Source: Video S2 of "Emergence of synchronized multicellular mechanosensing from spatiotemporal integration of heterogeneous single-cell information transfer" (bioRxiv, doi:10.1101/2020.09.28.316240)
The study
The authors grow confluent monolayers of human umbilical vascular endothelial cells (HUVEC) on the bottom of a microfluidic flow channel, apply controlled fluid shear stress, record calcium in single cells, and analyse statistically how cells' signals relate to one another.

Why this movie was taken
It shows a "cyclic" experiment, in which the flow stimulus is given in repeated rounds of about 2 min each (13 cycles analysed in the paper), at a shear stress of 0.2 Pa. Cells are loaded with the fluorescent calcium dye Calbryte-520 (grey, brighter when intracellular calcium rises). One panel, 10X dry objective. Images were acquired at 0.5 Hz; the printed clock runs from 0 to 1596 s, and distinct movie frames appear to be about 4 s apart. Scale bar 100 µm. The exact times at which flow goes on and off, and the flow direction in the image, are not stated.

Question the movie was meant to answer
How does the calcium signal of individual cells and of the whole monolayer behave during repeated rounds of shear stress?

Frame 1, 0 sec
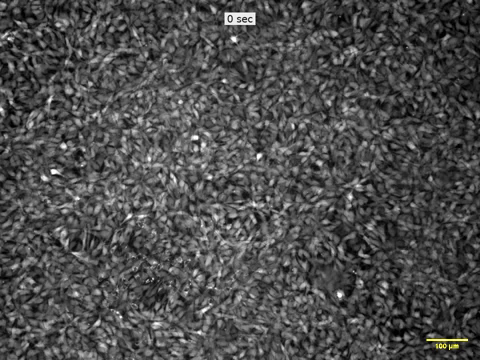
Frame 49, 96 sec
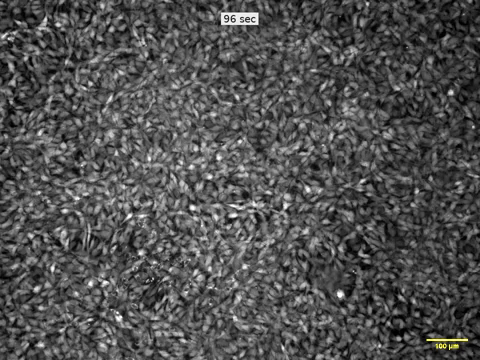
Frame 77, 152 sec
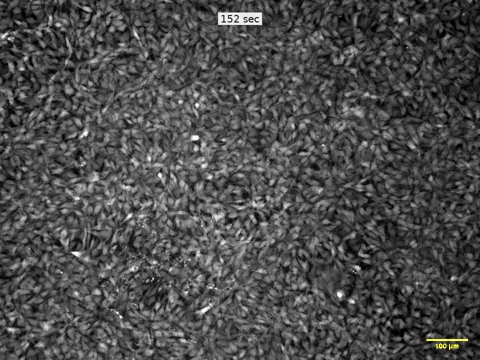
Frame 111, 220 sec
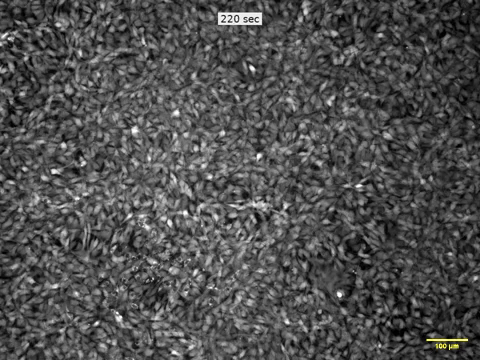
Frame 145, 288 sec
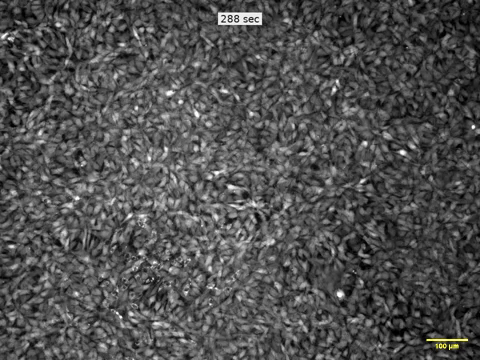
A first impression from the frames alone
Individual HUVECs hold their own stable periods (about 190 s and about 160 s), different from each other and from the 120 s round. The tapering cell fires at about 152, 332, 524, 704, 900, 1108, 1296 and 1480 s (tracked in the notes) and is also bright at 0 s. Its intervals stay at 180-208 s for over 20 min. In the contact sheets a second cell is bright at 0, 152, 320, 640, 820, 956-980, 1140, 1320 and 1456-1504 s. That fits steps of about 160-165 s, with one firing (near 480 s) not sampled. A 120 s stimulus would give both cells 120 s, 240 s or a fixed ratio of it. Two stable, unequal periods suggest that each cell's IP3 supply, ER refilling and receptor recovery set its pace, and that 0.2 Pa fails to entrain them. This is unusual for a stimulus expected to reset the signal every round. The timekeeping mechanism is inferred.

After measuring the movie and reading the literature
Some vessel-lining cells keep personal calcium pace
In one movie of a vessel-lining cell sheet said to receive flow pulses about every 2 minutes, 277 of 1021 active spots flashed calcium at least six times, each tending to keep its own interval, with only a faint trace of a 2-minute rhythm.

What cannot be settled comes first. There is no flow log, no no-flow recording and no drug or coupling block, so 'flow fails to entrain', cell autonomy and the proposed IP3, store and receptor clock are untested. One movie was measured; the only other informative movie, step-flow S1, does not repeat the finding (0 of 1), though it is no matched control.

Both cells the reader noticed are real. The tapering cell fires eight times after the start, every 191 s on average with 6% variation; the second fires nine times at 164 s with 13% variation. Drift and brightness changes are too small to explain them. The second cell's later intervals wander from 136 to 208 s, and the first is third most regular of 277, a best case.

Of 1021 variable spots, 277 fired at least six times; 744 did not. Their mean intervals run from about 130 to 260 s, the upper end partly set by the six-firing rule. Only 126 of 277 have a CV below 0.2. Within the 277, intervals belong to the cell: shuffling destroys the similarity (0.31 against at most 0.06), and two stricter thresholds agree. Regularity exceeds random firing with a dead time up to 100 s. With 120 s it comes near, and that null gives more cells below CV 0.1 (9.4%) than observed (6.9%). 'Noisy recovery-limited firing with a personal rate' is safer than 'clock'.

Periods do not gather at 120, 180 or 240 s (23 of 126 regular firers), and the next interval does not depend on phase of a 120 s clock. Against this, 3625 pooled onsets carry a weak, unsteady modulation near 120-130 s, and cells with two or more events show a tiny phase preference at 120 s. Neighbours coincide slightly more than chance but do not share periods. Strong entrainment is not seen; weak influence is not excluded.

The population mean shows no 120 s beat, although an injected beat of half its size was detected; Fig. 3B has a sharp one. The stimulus may have been weak, or the movie unlike that plot.

Cell-specific calcium rates are known in HeLa and HEK cells. What is left as new is the case: repeat firers in a confluent HUVEC sheet said to be under flow rounds. Figs 1, 3, 4 and S13 and the text passages read do not report single-cell periods; Figs 5, S11, S12 and S14 were not opened. I judge it a new case of a known kind.

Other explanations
1. Stimulus absent, weak or mistimed in this file, so nothing to entrain to (about 30%, compatible with the main account). For: the population mean folded at 116-126 s explains 5-9% of variance, like other periods (median 7%), whereas an added sawtooth of half its SD gives 20%; Fig. 3B shows a sharp ~120 s beat and shrinking spread relative to the mean that this movie lacks (spread does fall here, 0.032 to 0.018, but SD of mean over spread stays 0.24 to 0.27). Methods list cyclic replicates at 0.1 and '2 Pa', the movie 0.2 Pa. Against: legend says cyclic; weak 120-130 s modulation.
2. Locking at fixed ratios (3:2 = 180 s, 2:1 = 240 s), about 5%. Against: no enrichment (23 of 126); the tapering cell's phase cycles (R 0.10).
3. Refractory random firing with cell-specific rates, no true oscillator (about 40% as the better wording of the main account). A 120 s dead time gives median CV 0.29 vs 0.21 and 17% vs 24% below 0.15, but 9.4% vs 6.9% below 0.1.
4. Neighbour-driven firing through coupling, about 10% as main cause. For: neighbouring onset coincidence within 8 s is 9.4-10.2% vs 4.5-6.1% shifted (optical spill possible); against: neighbours do not share periods.
5. Drift, focus or display artefact, under 2%.

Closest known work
Nearest opened: PMC3903530 (passages): HeLa cells under histamine have cell-specific, reproducible calcium frequencies ('fingerprints'), with PLC-beta1/beta4 contributing. Left as new here: cell-specific intervals in 277 repeat firers of a confluent HUVEC sheet said to be under 2-minute flow rounds, in one movie.
PMC5646906 (passages): HEK293T under constant carbachol show widely differing spike frequencies, some nearly regular; also sinusoidal stimulation.
PMC2917103 and PMC10754692 (passages): interval SD rises linearly with mean, recovery-limited stochastic spikes, conserved CV despite cell differences. Here SD rises with mean, slope 0.34, r 0.41.
PMC6190056 (passages): HUVEC under dynamic shear (60 s protocol, 3 min recording); the 20-cell average shows a dynamic response to dynamic shear. Opposite emphasis.
PMC4873241 (passages): HUVEC under 5 uM histamine; irregular unsynchronised oscillations in networks, not in monolayers. Here a confluent sheet.
PMC6409003 (passages): corneal endothelial monolayers oscillate after wounding.
Lead not opened: Helmlinger 1996, 'Pulsatile and steady flow-induced calcium oscillations in single cultured endothelial cells', seen only as a citation in PMC6190056; likely the nearest precedent.

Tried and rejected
Drift, focus and brightness artefact: too small. Codec keyframes at 300 s multiples: not in the cells' intervals. Locking at 1:1, 3:2 or 2:1: no enrichment. Phase-dependent interval change: none at 120 s, no positive control. Spatial gradient of period: none (r -0.03 and 0.05). Lowest detection threshold (prominence 15): ICC undefined (probably zero-length intervals from overlapping half-rises) and vector strength at 120 s fell to 0.033; not used as support. Fold of population mean: no 120 s beat; an injected one was detected. The 10% injection control is a single draw, so no bound on entrained cells is claimed.

